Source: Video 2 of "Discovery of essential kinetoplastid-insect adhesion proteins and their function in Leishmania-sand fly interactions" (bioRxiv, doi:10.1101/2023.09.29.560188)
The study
Leishmania parasites live in sand flies as swimming promastigotes and as haptomonads, a form attached through its flagellum. The authors compared flagellar proteins of the two forms, picked candidates including KIAP1 and KIAP3, and study them with fluorescent tags and gene deletions in Leishmania mexicana.

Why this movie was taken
It is part of the time-lapse series following tagged proteins in living cells about to adhere to glass in culture. This line carries two endogenous tags: KIAP1 fused to mNeonGreen (KIAP1::mNG, green) and KIAP3 fused to mCherry (mCh::KIAP3, magenta). KIAP1 is a predicted membrane protein. No gene is deleted. One panel: confocal fluorescence merged with bright field, showing the cell body and flagellum. Cells were cultured 12 h in a glass-bottom dish, washed, and imaged at 28°C with 5% CO2. About 25 min is played at 100x speed; 75 frames, so roughly 20 s apart (calculated). No clock is printed. Scale bar 5 µm.

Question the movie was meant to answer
Where are the two proteins in the cell over time, and how do the flagellum and cell body behave meanwhile?

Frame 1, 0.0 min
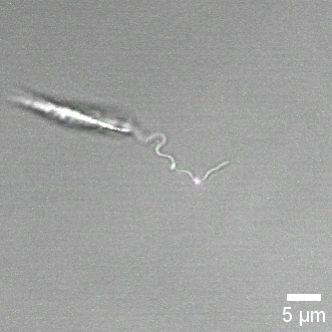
Leishmania promastigotes swim with a single flagellum that emerges from a pocket at the anterior end of the cell body and pulls the cell forward, driven by dynein along its axoneme. In the sand fly, and on glass in culture, some promastigotes become haptomonads. Their flagellum is shortened and enlarged, and its membrane is held to the surface by a dense plaque linked to internal filaments; in mature haptomonads KIAP1 and KIAP3 both lie in that plaque [PMC13416946]. This movie asks where the two proteins sit as one cell moves toward adhesion; with no gene deleted, it shows their normal behaviour but cannot test whether they are needed.

The cell still has promastigote form: a slender body roughly 18 µm long and a long, undulating flagellum of about 20 µm, so large-scale shortening is not evident. The flagellum is already specialised locally, however. mCh::KIAP3 is concentrated in one small spot, where KIAP1::mNG appears to overlap it. The flagellum bends sharply there and continues almost 6 µm beyond, so the spot is not at the tip. It is probably an early contact with the glass, although one frame cannot show anchoring. About 4 µm nearer the body the flagellum carries a second irregularity, a small bright swelling without obvious KIAP3. It is probably a local deformation of the flagellar membrane, which other adhering promastigotes show as they probe a surface [PMC10195081].

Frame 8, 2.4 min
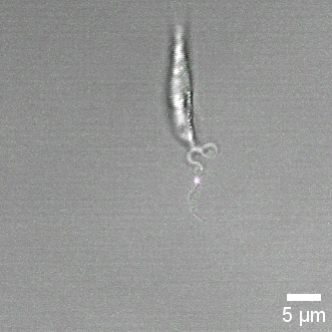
The flagellum is held to the glass at the KIAP3 spot, and the cell now moves around that point. The mCh::KIAP3 spot, with KIAP1::mNG still apparently overlapping it, stays in place while the body swings one way, back, and then further round, about 70° from its starting angle. This strongly supports the earlier guess of an adhesion point. It also suggests that a small contact can resist the forces of a beating flagellum, probably through links from the membrane to the internal skeleton.

The axoneme remains active on both sides: the distal segment sweeps freely, and the proximal segment buckles into a closed loop by 1.4 min. That looping brings the anterior end from about 12 to 5 µm from the spot, so most of the approach comes from folding, with no clear evidence yet of disassembly. The contact may also be starting to shift along the flagellum. The swelling on the proximal side comes from about 4 to 2 µm from the spot by 2.0 min, while the distal segment lengthens slightly, from 5.7 to about 6.6 µm. At 2.0 min the swelling shows more KIAP1::mNG than mCh::KIAP3, the first hint that the two proteins are not always together. The body looks broader from 1.4 min, but rolling or a focus change could explain this.

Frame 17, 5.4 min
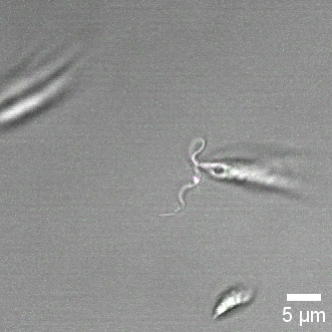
The flagellum now passes through its fixed contact: the spot holds its place on the glass while the flagellum beyond it lengthens steadily, from about 6.6 µm to 7.6 µm at 3.4 min, 8.7 µm at 4.4 min and 9.6 µm at 5.1 min. The swelling that lay on the body side reaches the spot at about 3 min and from 4.1 min sits just beyond it. The two changes agree in direction and size, so the contact has moved about 4 µm toward the base since the start. In other adhering promastigotes the attachment region likewise appears to slide along the flagellum [PMC10195081]. Whether membrane slides or new proximal membrane attaches as distal membrane lets go cannot be told here.

The body swings back and forth, then after 4.1 min turns roughly 130° within about 1.3 min, yet the spot keeps its grip. A neighbour passes beside the body at about 4.4 min, so a push or flow could have added to the turn. The anterior end is now only about 2 µm from the spot; the persistent proximal loop explains most of that approach.

The swelling looks richer in KIAP1::mNG than in mCh::KIAP3 at 4.4 min, so KIAP1 may gather in deformed membrane beside the contact, although the signal is faint. The posterior body leaves focus, suggesting that it tilts relative to the glass. The dark oval near its anterior end is probably the contractile vacuole or flagellar pocket.

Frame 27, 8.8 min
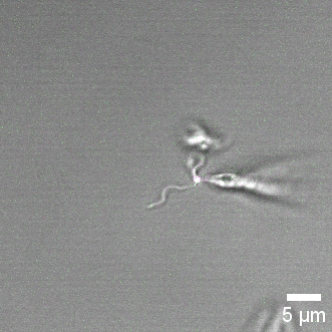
The flagellum stays pinned at the KIAP3 spot, and its proximal part now folds back so that the cell body is held close to the contact. The body ranges over about 90° between 6.1 and 8.4 min before returning near its 5.4 min angle, yet the spot does not move, even when a neighbour lies across it at 8.4 min. From about 6.8–7.1 min, the two limbs of the proximal loop converge at the spot instead of crossing beside the anterior end, which stays only 1–2 µm away. Two stretches of flagellum, one near the base and one about 10 µm further out, therefore now meet at the same place on the glass.

Faint mCh::KIAP3 signal now seems to continue from the spot toward the anterior end. Perhaps the proximal membrane is gaining KIAP3 as it nears the glass, an early step in moving adhesion toward the base, but crossing flagellar segments could also add up to this signal. KIAP1::mNG is clearest away from the spot: in the swelling beside it at 6.4 min, then in a blob within the loop, brightest at 8.4 min. It is too faint to follow continuously, and whether this blob is the same swelling is uncertain.

The distal segment keeps its 9–10 µm length and still bends, so shortening is not supported and the earlier shift through the contact has paused. The loop looks smaller at the end, but a neighbour beside it and a tilt out of focus could explain that.

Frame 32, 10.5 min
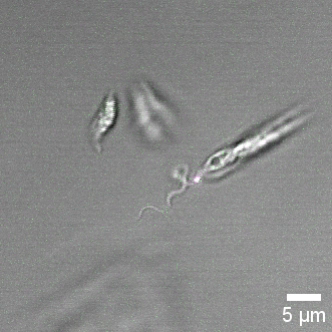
The grip on the glass now lies near the flagellum's base, and the former loop hangs beyond it. The change is abrupt. At 9.5 min the loop's stalk and the free tail still both start at the KIAP3 spot; one frame later, at 9.8 min, only one short strand, about 2 µm long, runs from the spot to the loop, whose crossing lies clear of it, with the free tail continuing beyond. The path now appears to be body, spot, loop, tip, so calling the loop purely proximal no longer fits.

Since the spot began about 15 µm along the flagellum from the body, adhesion has passed to proximal membrane at the same place on the glass. The loop leaves the spot with its size little changed, which favours sudden release of the older distal contact, with the proximal one holding, over 10 µm of flagellum sliding through within 20 s. A neighbour streaks across the spot and loop at 9.5 min and may have tugged the distal strand free.

Faint mCh::KIAP3 flanks the spot on both strands, which fits recruitment to proximal membrane; KIAP1::mNG remains too weak to separate at the spot. The body swings about 50° without dislodging it. The flagellum still bends and remains long, so the grip has reached the base without clear shortening.

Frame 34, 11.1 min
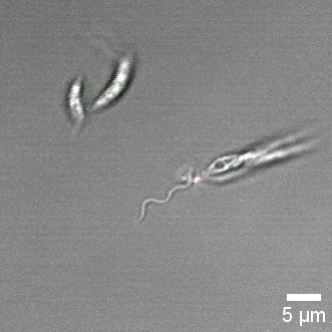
The short attachment near the flagellum's base now acts as a pivot for the whole cell. The body swings about 50° one way by 10.8 min and then most of the way back, while the mCh::KIAP3 spot stays fixed and the anterior end remains 1–2 µm from it.

At 10.8 min the loop swings out clear of the body on a short stalk of two closely crossed strands, one apparently leading from the spot and the other continuing into the free tail. This supports the earlier reading that the loop lies beyond the grip. Its smaller appearance at 11.1 min is probably tilting out of focus, not resorption, because the tail still reaches about 10 µm from the spot and keeps bending.

Faint mCh::KIAP3 still extends from the spot toward the body and briefly along the distal strand, so the contact may be slightly elongated, but it has not clearly grown. KIAP1::mNG cannot be separated from background.

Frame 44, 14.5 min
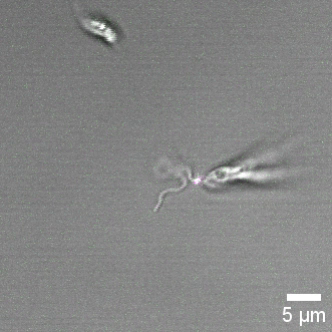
The flagellum keeps its grip near the base, and the cell body pivots on it like a tethered rod. The body turns slowly through about 30° until 12.2 min, then swings back and forth between almost every pair of frames, through widening arcs of roughly 20 to 50°, while the KIAP3 spot stays put. The contact therefore allows rotation but resists displacement. With 20 s between frames, the true rhythm may be faster than it looks. Axonemal bending probably drives much of the swinging, although a neighbour passing at 12.2 min may have contributed flow.

The loop is sharply visible again in most frames from 11.8 to 14.2 min, about 3 µm across, with a single strand linking it to the spot. This confirms that it lies beyond the grip and had not been resorbed; it drops out of focus during some swings and again at 14.5 min. The free tail keeps bending, with no clear shortening. A small knob, greenish with KIAP1::mNG in some frames, now stands on the tail side of the loop's neck, about 8 µm from the tip. That matches the position of the early membrane swelling, so it may be the same structure.

mCh::KIAP3 remains concentrated in the spot, with faint signal on the adjoining strands. The anterior end almost touches the spot in some swings and draws back to about 1 µm in others. The body looks alternately narrow and broad, with a forked posterior, probably from rolling and tilting rather than lasting remodelling.

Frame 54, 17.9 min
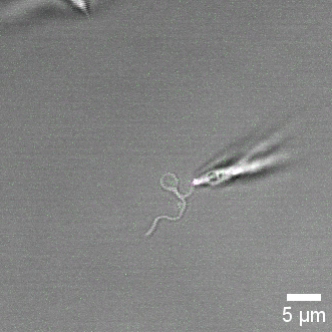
The grip now lies where the flagellum emerges from the cell body. At 14.5 min a gap of about 1 µm still separated the KIAP3 spot from the anterior end; by 15.2 min the tapered end meets the spot, and the gap no longer reopens as the body swings. The spot has stayed in place to within about half a micrometre, so the cell has been drawn onto its anchor, although rolling or tilting could help close so small a gap.

The whole exposed flagellum now swings beyond the grip, often changing direction between frames, while the body pivots through about 45°. A neighbour crossing the body at 16.2 min fails to dislodge it. The loop keeps its roughly 2.5 µm width and narrow neck as it swings, so its strands are probably twisted or stuck together. With the 10 µm tail intact, adhesion has clearly come before any shortening.

mCh::KIAP3 is strongest at the contact and trails faintly for 1–2 µm into the tapered anterior tip, as if the protein also lines the flagellum where it leaves the cell. KIAP1::mNG shows as specks on the loop at 16.9–17.2 min and at the knob beside the loop's neck at 17.9 min. These may be a pool outside the contact, but each is brief and faint.

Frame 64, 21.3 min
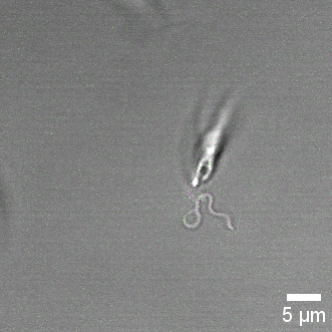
The cell stays anchored where its flagellum emerges, and the grip still acts as a pivot. The body turns about 70° by 18.6 min and reaches about 110° from its starting angle at 19.3 min, with a neighbour close by, then returns about 50° within the next 20 s. The contact marked by mCh::KIAP3 does not shift. After 19.6 min the body swings only within about 25°. The smaller swings could mean the cell is settling, but similar pauses came before.

The free flagellum changes shape between frames, with its narrow-necked loop and bending tail intact. The tail still measures roughly 9–10 µm along its curves, so there is no convincing disassembly. The link to the grip fades at 21.3 min, probably because it lifts out of focus, not because it has broken.

The most consistent KIAP1::mNG signal now lies inside the cell's anterior end, around the clear oval 3–4 µm behind the contact. It is present in most frames from 18.9 min, exceeds the mid-body, and is stronger than over the preceding minutes. The oval is either flagellar pocket or contractile vacuole; a membrane protein there could be on its way to the flagellum through the pocket, though a change in tilt could also have brought it into focus. mCh::KIAP3 instead speckles the link at 19.6 min and lies just beyond the contact at 21.3 min, where bright-field brightness partly masks the spot.

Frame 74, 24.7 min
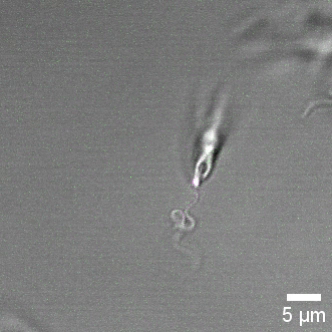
The cell is held by its KIAP3 contact to the end of this interval, and that contact still lets it rotate. A neighbour passes against the body at 22.0 min. The body then swings about 40° by 22.3 min and drifts back slowly over the next two minutes, while the spot stays fixed where the flagellum emerges.

The link from the spot to the free flagellum is clear again and speckled with mCh::KIAP3, supporting the view that it had only left focus. The free flagellum still swings from side to side. Its loop keeps its shape until 24.0 min, bunches up out of focus at 24.3 min, then appears as two small loops at 24.7 min, probably because the flexible tail has folded across it. The tail persists beyond, partly out of focus, so this is not shortening.

KIAP1::mNG around the anterior oval is at its strongest so far: averaged over these minutes it clearly exceeds the mid-body and the background, while KIAP3 stays with the contact and link. The two proteins therefore differ in where they are found as well as sharing the early contact. KIAP1 may be collecting at the flagellar pocket, where membrane proteins enter the flagellum, but a contractile vacuole or a change in tilt remains possible. Over nearly 25 min, adhesion reached the flagellar base without visible disassembly, so the cell has not acquired the full haptomonad form.

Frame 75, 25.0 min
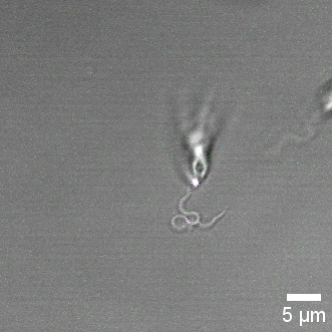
The cell ends the movie still anchored by its KIAP3 contact where the flagellum emerges. The mCh::KIAP3 spot has not moved, while the body turns only about 15° and its posterior half blurs further, probably because it tilts away from the glass. Other cells turn fully upright only as adhesion matures [PMC10195081], so this is at most a beginning.

Almost the whole free flagellum now lies in focus, giving the best check on its length. It runs from near the spot through two adjoining loops to a clear tip, roughly 20–25 µm along its curves. This strongly argues against shortening so far. The tail has swung about 90° or more in 20 s, so its axoneme probably still beats, although flow from a passing cell could contribute. Both loops persist, which fits a second coil formed as the tail crossed itself.

mCh::KIAP3 is much weaker on the link than at 24.7 min, so signal there is intermittent, with no steady spread. KIAP1::mNG around the anterior oval is faint in this single frame, where the body is tilting, so the frame adds little to the pool seen there over the preceding minutes.

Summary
*Leishmania* promastigotes can anchor to a surface through a small patch of flagellar membrane, probably linked to the internal skeleton. At 0.0 min this cell already had a KIAP3-rich spot almost 6 µm from the flagellar tip. The spot stayed put on the glass, to within about half a micrometre, while the body swung around it, so it behaves as an adhesion site. The contact then moved toward the base in two ways. From 0 to 5 min the flagellum beyond it grew gradually from 5.7 to 9.6 µm, and a membrane swelling on the body side passed to the far side. Meanwhile the proximal flagellum folded into a loop and brought the anterior end within about 2 µm. By about 7 min both limbs of the loop met at the spot; between 9.5 and 9.8 min the outer strand let go, leaving the loop beyond a grip near the base. From 15.2 min the grip lay where the flagellum emerges, and it held to 25.0 min despite repeated swings and passing neighbours. The free flagellum kept bending and did not shorten: at least 20 µm at both start and end. Adhesion therefore reached the base before any evident shortening, and the full haptomonad form was not seen.

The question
The movie answers partly. mCh::KIAP3 is clear: it is concentrated at one spot, fixed on the glass, first on the distal flagellum (0.0 min) and finally at its base (15.2–25.0 min). Weaker signal on adjoining strands is intermittent (8.8, 11.1, 21.3 min). KIAP1::mNG appears to overlap the spot early (0.0–2.4 min), but afterwards bright-field contrast hides it there. Away from the spot it shows briefly in the membrane swelling and loop (2.0, 4.4, 8.4 min), and more consistently around the anterior oval, strengthening from 18.9 min. That oval is flagellar pocket or contractile vacuole. The behaviour is clear: the flagellum folds, its grip shifts toward the base, and the body pivots on it while the free part moves. The molecular step behind the shift is not resolved, and with no deletion, the movie cannot show that either protein is needed. Other work finds both in the mature adhesion plaque and essential for adhesion [PMC13416946].

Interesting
1. The contact shifted about 15 µm along the flagellum while staying at one place on the glass, first gradually, then by an abrupt release within 20 s as a neighbour passed. Sliding of the attachment has been described in other cells [PMC10195081]; here a loop seems to bring a proximal stretch to the same site, and the distal one then lets go. I am fairly sure of the sequence, unsure whether the early phase is sliding or continual reattachment. Faster TIRF imaging, with photobleached marks on a tagged axoneme, would distinguish them.

2. KIAP1 signal strengthened around the anterior oval as the grip reached the base, while KIAP3 stayed with the contact. New KIAP1 may collect at the flagellar pocket on its way into the flagellum. Confidence is low to moderate, because the body also changed tilt and the signal is faint. Separate fluorescence channels in three dimensions, with a flagellar pocket marker and photobleaching, would test it.

3. The loop kept a narrow neck from about 12 to 24 min despite vigorous swinging. Flagellar membrane may stick to itself, perhaps through the same adhesive components, or the strands may simply be twisted. In other cells looped membrane fuses later, when the flagellum shortens [PMC10195081], so early sticking could prepare for that. Confidence is low. Electron microscopy of looped flagella, and loop counts in KIAP deletion lines, would help.

